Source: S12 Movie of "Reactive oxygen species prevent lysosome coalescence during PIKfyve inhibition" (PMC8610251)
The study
The authors use cultured cells to ask how reactive oxygen species (ROS), generated by several different agents, affect lysosome size, number and dynamics, including when the lipid kinase PIKfyve is inhibited. Microtubules and lysosome motility are among the processes examined.

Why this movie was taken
It belongs to a set comparing lysosome motility in human RPE (retinal pigment epithelium) cells given vehicle, ROS agents, or nocodazole, a drug used to depolymerize microtubules. Here cells received 5 μM nocodazole for 60 min; no PIKfyve inhibitor is mentioned. Lysosomes (a term the authors use to include late endosomes and endolysosomes) were pre-labelled with Lucifer yellow, a fluid-phase dye taken up for 2 h and chased for 1 h; it appears white on black. One panel, live spinning disc confocal, a single mid-cell plane, one frame about every 8 s for about 6 min (printed clock 0:00 to 5:47). Scale bar 10 µm. Thin white lines near the spots are probably tracks drawn by the tracking software (Imaris); the caption does not explain them.

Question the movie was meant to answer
How do labelled lysosomes move, if at all, in RPE cells treated with this dose of nocodazole?

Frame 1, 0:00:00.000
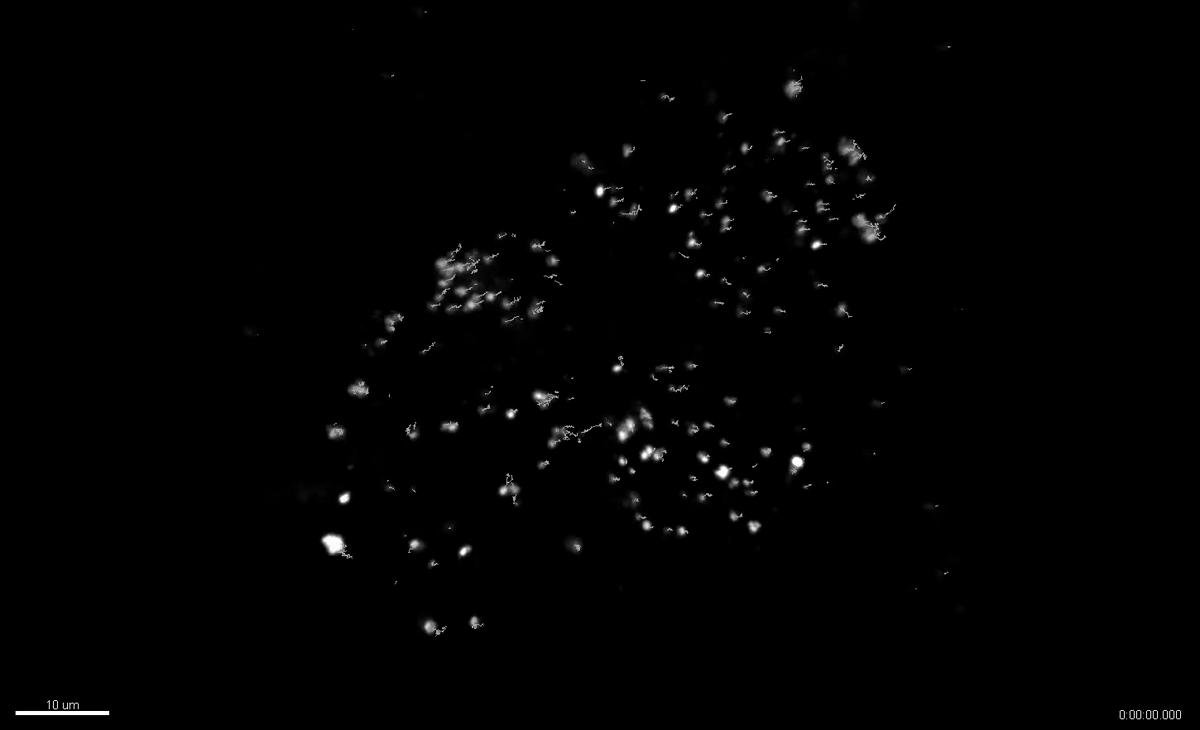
These RPE cells have stored Lucifer yellow in their lysosomes: the dye entered with engulfed fluid, and the chase let it pass into late endosomes, lysosomes and their hybrids. In untreated cells, kinesins generally carry these organelles outward along microtubules and dynein carries them toward the nucleus, in fast runs separated by pauses. This traffic lets them meet, fuse and split. Nocodazole binds free tubulin so that microtubules shrink without regrowing. The movie therefore asks what motion remains after an hour of drug, although some stable microtubules may survive, and the polymer is not labelled here.

The lysosomes are now scattered through the cytoplasm as separate puncta and a few loose groups, with no single tight cluster beside a nucleus. That fits loss of dynein-driven gathering, but one frame without a control cannot show it. Their brightness varies widely, so dye load probably differs, though depth relative to the focal plane also matters. The tracks, apparently drawn for the whole recording, are mostly short and jagged, about 1–2 µm, as expected for confined jiggling. Many neighbours share a similar orientation, suggesting drift of the cell or stage rather than individual transport. One longer path, near the middle of the field, may mark a remaining directed run.

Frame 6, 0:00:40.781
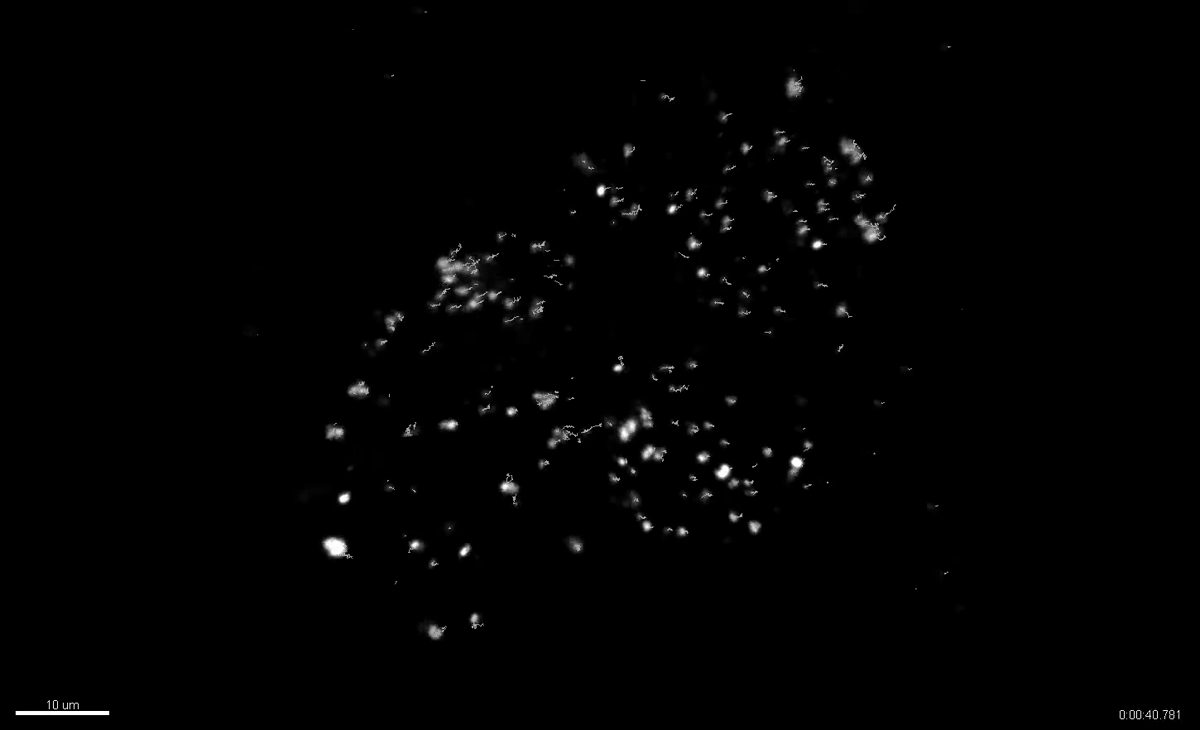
Most lysosomes are held almost in place, as expected if few microtubule tracks remain for motors to use. Over 41 s the bright, isolated puncta keep the same neighbours and shift only about 0.1–0.2 µm, largely in one shared direction, which supports drift of the cell or stage as a large part of the short, aligned tracks. The crowded cytoplasm and the actin network probably confine the organelles further.

The far edge of the upper cluster shows the main exception. Between 17 and 25 s one body of a compact group stretches into a narrow, curved process 2–2.5 µm long; by 33 s the process has withdrawn and a separate dim lysosome sits about 2.4 µm away, where there was none before. That looks like a tubule that broke, or a small lysosome leaving fast enough to smear. Kinesins can extend lysosomal tubules in other cells (PMC10203878), so a surviving microtubule may lie here, though actin could also help. The dye fills the lumen and cannot prove membrane scission.

At the edge of the dense group, another lysosome steps about 1.2 µm in the last 8 s and loses nearly half its signal, while a small second punctum appears nearly 3 µm from it. It may be starting to move or leaving the focal plane.

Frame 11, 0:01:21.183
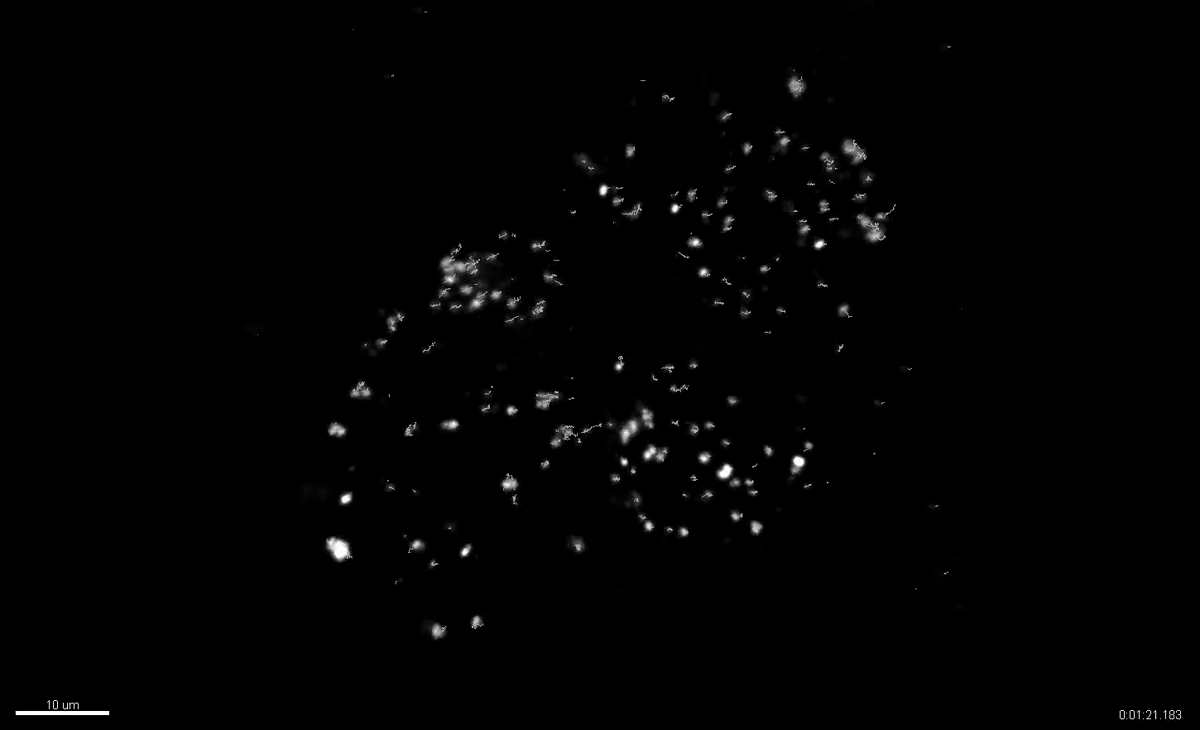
Most lysosomes stay confined for another 40 s, so the cells still show no sign of general long-range traffic. Widely separated puncta move together by about 0.2–0.3 µm in the same direction as before, which strengthens the case for drift. Beyond that they mainly wobble. The largest bright body changes from a compact oval to a more lobed outline, so it may be several touching lysosomes shifting against one another.

The lysosome at the edge of the dense group gives the clearest exception. Its signal almost vanishes at 0:49; at 0:57 a bright punctum lies beside the spot where the small second punctum had just been, and by 1:05 it has moved about 1.4 µm further inward, where it stays. It ends about 2.4 µm from the starting place, and its dye signal is close to that of the lost lysosome, which favours one organelle swinging briefly out of the plane and back. Since two puncta were visible at once at 0:41, two lysosomes trading places remains possible. The travel, about 1.3–1.4 µm in each of two 8 s steps, exceeds the jiggling elsewhere and could use a surviving microtubule segment.

The dim lysosome released at the far edge of the upper cluster remains separate. Another dim one sits on the long central path without clearly outpacing the drift.

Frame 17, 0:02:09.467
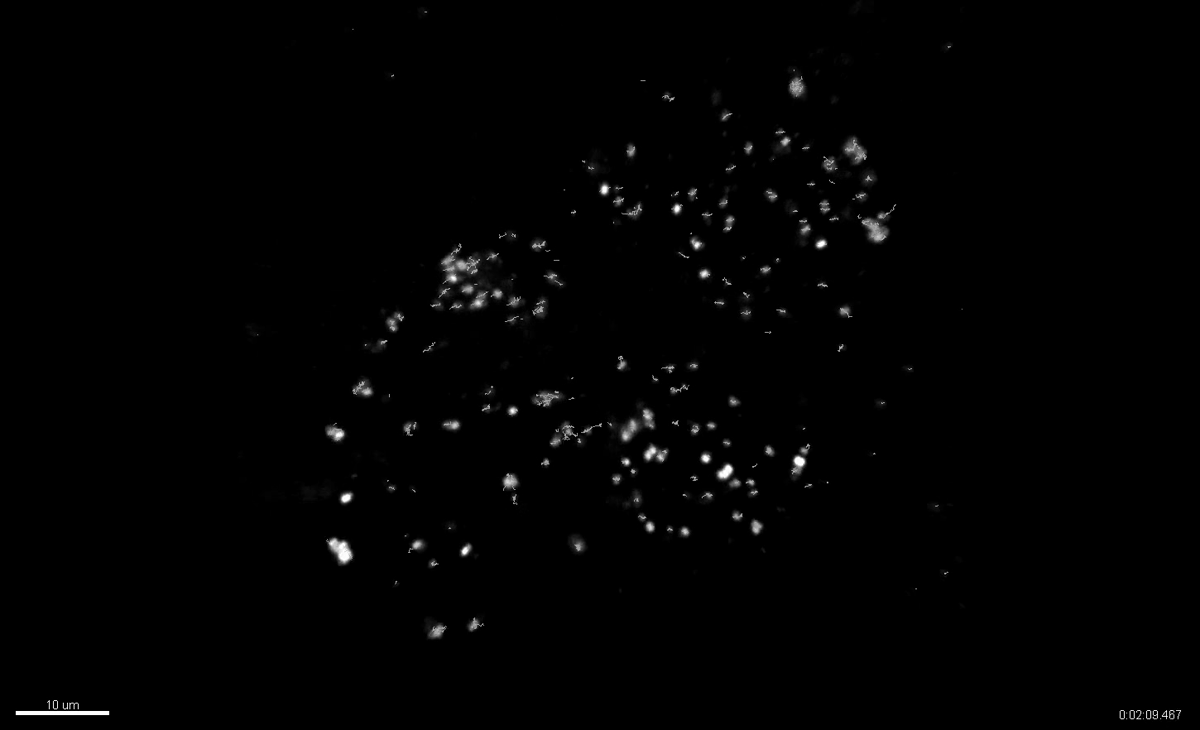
The lysosomes remain caged for another 48 s, and no punctum makes a convincing hop, so directed runs look rare rather than merely slow. Isolated lysosomes in distant parts of the field share a shift of about 0.2 µm in the same general direction as before, again mostly drift. The lysosome on the long central path does not clearly outpace them.

What motion there is occurs between close neighbours. Below the loose central group, a pair that began as two lobes about 1.3 µm apart finishes closing into one rounded body, with nearly the same total dye signal. Fusion would do this, but so would one lysosome rolling over the other along the line of sight, because a fluid dye does not outline their membranes. The largest bright body does the reverse, resolving into two lobes about 1 µm apart that still touch, which supports adjoining lysosomes sliding or rotating against each other, although the start of fission cannot be excluded. Thermal motion and actin-driven stirring could probably produce both rearrangements without microtubules. Close contact therefore persists, but these lysosomes gain few new, distant partners.

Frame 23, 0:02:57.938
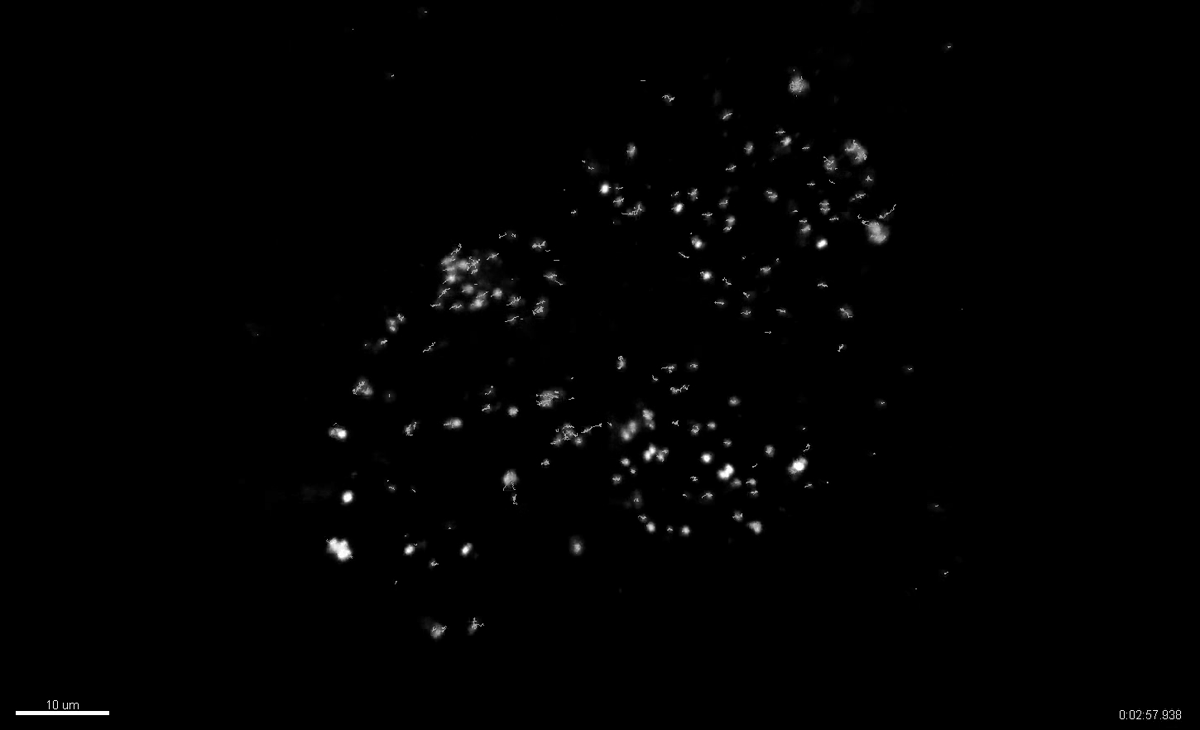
Lysosomes in these cells remain caged, and the shuffling between neighbours does not carry them far. The largest bright body, two touching lobes at the start, pulls back into a more compact, knobbly cluster. That reversal weakens the idea of fission under way and fits several adjoining lysosomes rolling around one another, though their membranes still cannot be resolved. The pair below the loose central group stays a single rounded body, so fusion remains open there, and the group at the far edge of the upper cluster becomes rounder.

One small lysosome near the largest body makes the clearest individual move: within about 8 s it shifts roughly 1.1 µm, becomes sharper and brighter, then stays put, while a faint remnant or a dimmer neighbour remains at the old place. It may have broken free of that neighbour and moved closer to the focal plane; a brief pull by actin or a surviving microtubule is possible. Isolated puncta otherwise share a drift of only 0.1–0.2 µm, and no sustained run appears.

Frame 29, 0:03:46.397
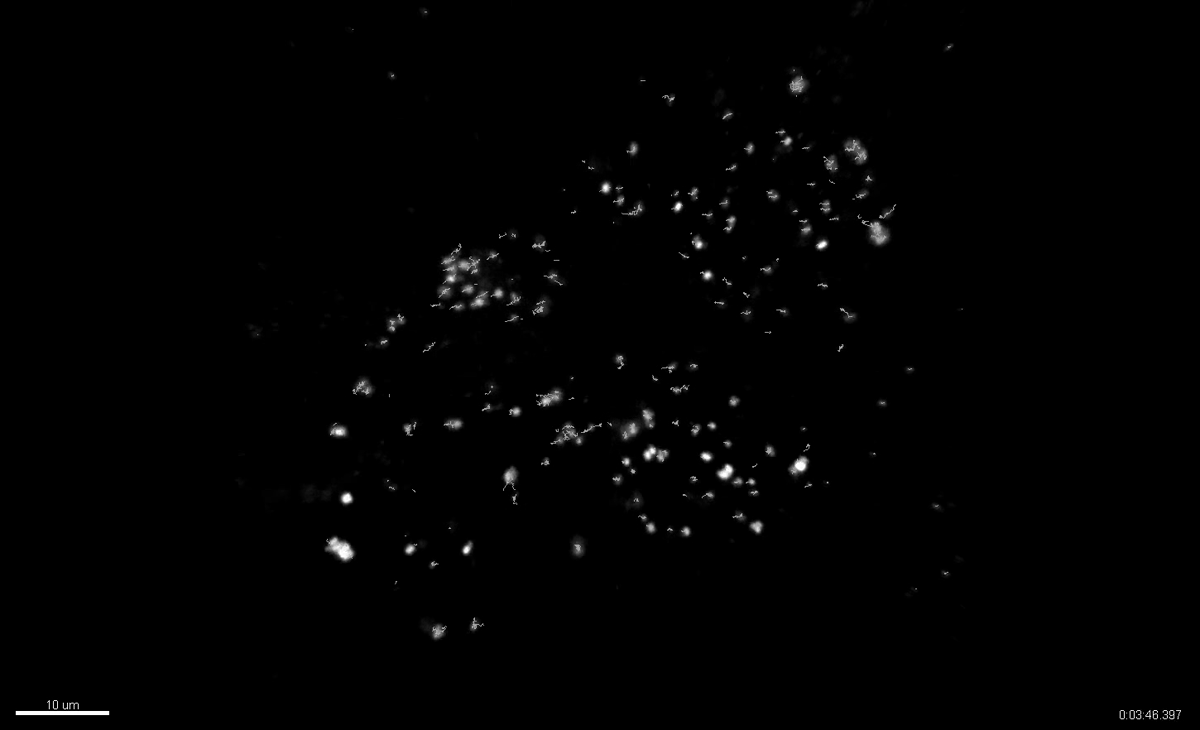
Caging persists for most lysosomes for another 48 s: those in every part of the field keep their neighbours. Most isolated puncta move only about 0.1–0.2 µm, and local wobble now matters about as much as the shared drift.

At the far edge of the upper cluster, a dim lysosome beside the compact group begins to edge outward, only about 0.3 µm so far. The lysosome on the long central path also gains a few tenths of a micrometre along it. Both shifts are close to the wobble, so neither is yet a clear run.

The largest bright body opens again from a compact cluster into an elongated, lobed one. Spreading, tightening and spreading once more fits several adjoining lysosomes repeatedly changing their packing, rather than steady progress toward fission or fusion, although tilting through the focal plane would look similar. The merged pair below the loose central group lengthens and creeps on in the direction it has taken since the start, across the drift, and the members of the loose group draw closer together. Thermal jostling and actin-driven stirring probably suffice for this, whereas long transport would need intact microtubules, as in other cells.

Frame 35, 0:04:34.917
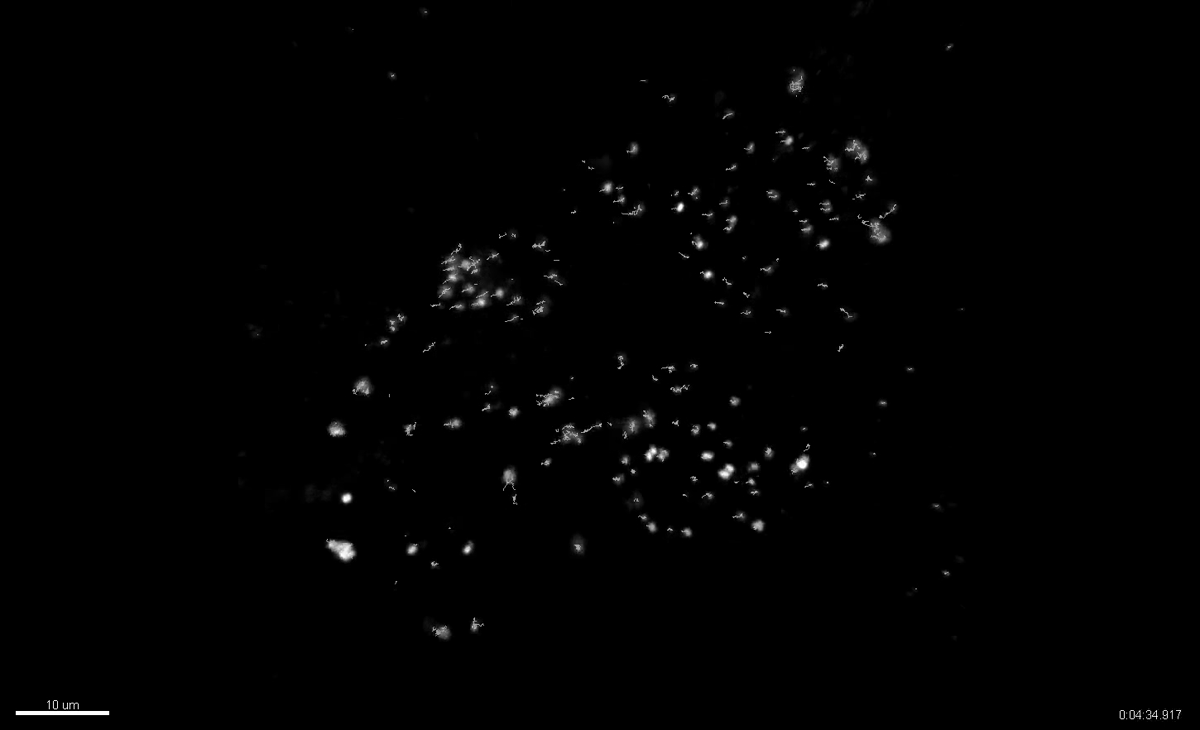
Two lysosomes now make slow, persistent moves while confinement still dominates around them. The dim lysosome on the long central path advances about 0.7–0.8 µm along it, nearly all within 24 s (4:03 to 4:27), while a neighbour near the same group moves only about 0.2 µm. At the far edge of the upper cluster, the dim lysosome beside the compact group moves about 0.8 µm outward, away from it. At roughly 0.02–0.03 µm/s these are far slower than usual motor runs, so actin pushing, or intermittent pulling on short surviving microtubules, is the likelier guess.

Most other isolated puncta shift by no more than about 0.2–0.3 µm, by drift and wobble together. The largest bright body tightens from its elongated, lobed form into a wedge, another reversal that favours repacking over progressive fission. The far-edge group stretches, and the dim lysosome released near it early on fades almost to nothing.

Several bright central puncta dim in place while dim ones at the thin outer margins brighten. That pattern points to a changing focal plane, perhaps with bleaching; dye release cannot be inferred from it.

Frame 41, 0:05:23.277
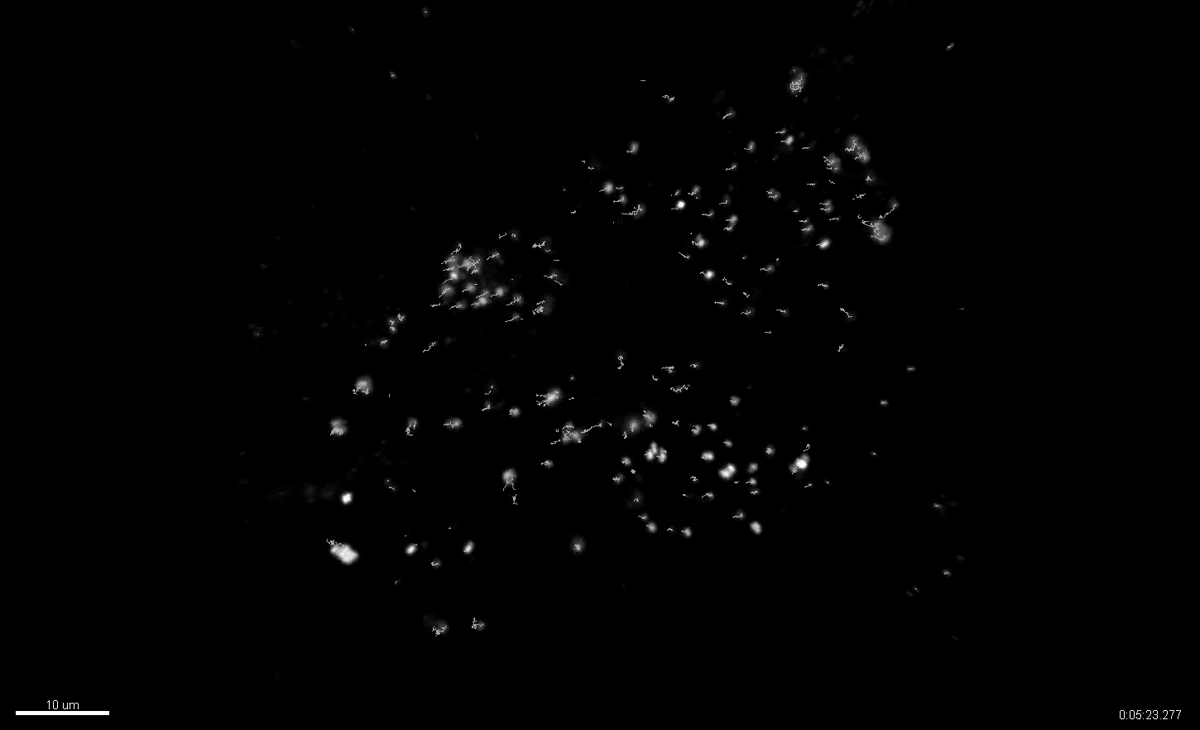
Most lysosomes stay caged through another 48 s, and the two slow movers come to rest. The one on the long central path gains about 0.4 µm more, reaches the path's end and stays there; the one leaving the far-edge group moves another 0.4 µm outward and also stops. Short, slow advances that end in a halt fit brief pushing or a short length of track better than continuous transport, although neither microtubules nor actin is visible here. Most isolated puncta again shift about 0.2 µm, much of it shared drift.

The dim lysosome that had separated from the far-edge group early in the recording is no longer detectable by 4:51; it may have left the focal plane, and nothing shows it rejoining the group.

Neighbours continue to repack. The largest bright body goes from a wedge to a more even, blocky cluster, and a bright cluster in the lower group shows more distinct lobes without releasing any. A rounded body near the outer margin becomes dimmer and mottled in place, while faint puncta at the thin margins keep brightening, as expected if the focal plane is shifting; dye loss or fission cannot be concluded.

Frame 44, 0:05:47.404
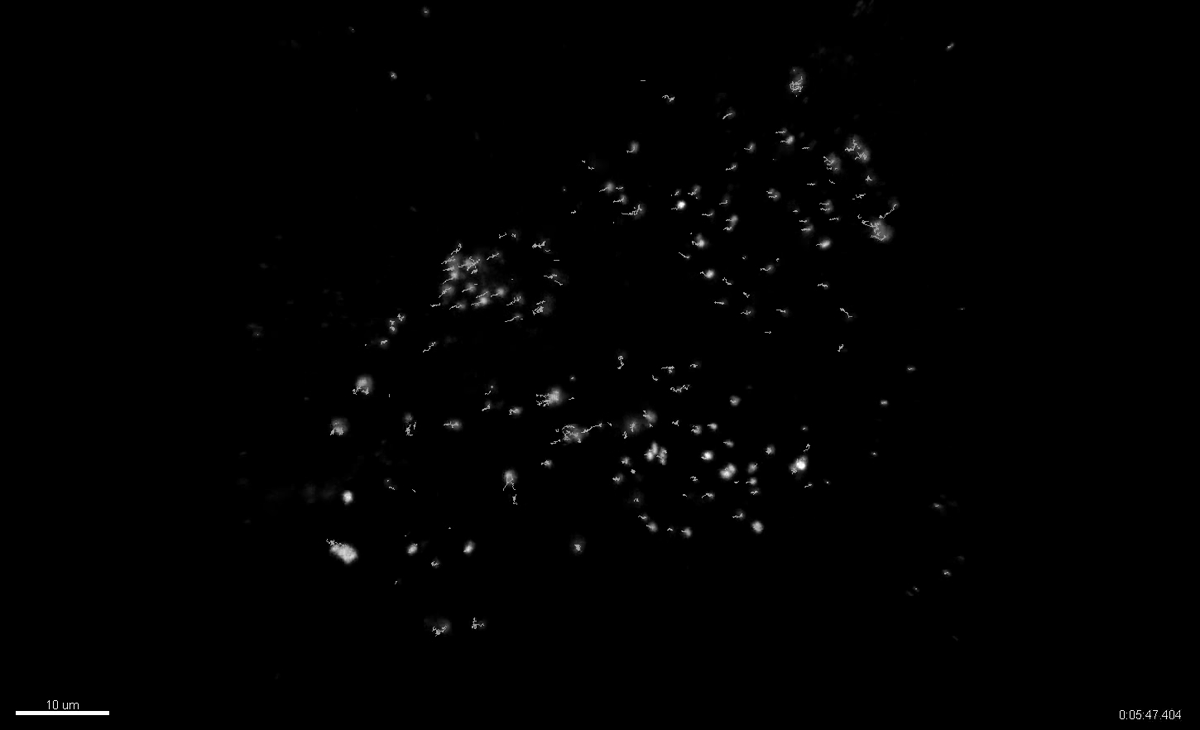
Lysosomes end the recording still caged: over these last 24 s almost all keep their places and neighbours, with shifts of about 0.1 µm. The clearest exception is a small lysosome between the loose central group and the outer margin, whose signal shifts about 0.5–0.8 µm in the final 8 s and dims. A brief actin-driven push or a tilt out of focus would explain it, and one step cannot show motor-driven transport. The largest bright body rounds slightly without shedding anything.

Over almost six minutes, a few lysosomes escaped confinement briefly: one split or slipped from the far-edge group, one probably swung about 2.4 µm at the edge of the dense group, and two crept 1–1.5 µm and stopped, one of them along the long central path. The shared drift totals about 0.9 µm, enough to explain much of the short, aligned tracks. In the study's vehicle-treated RPE cell, by contrast, lysosomes move much further between frames. Lost microtubule tracks would explain the difference, though only a look at the polymer would confirm it.

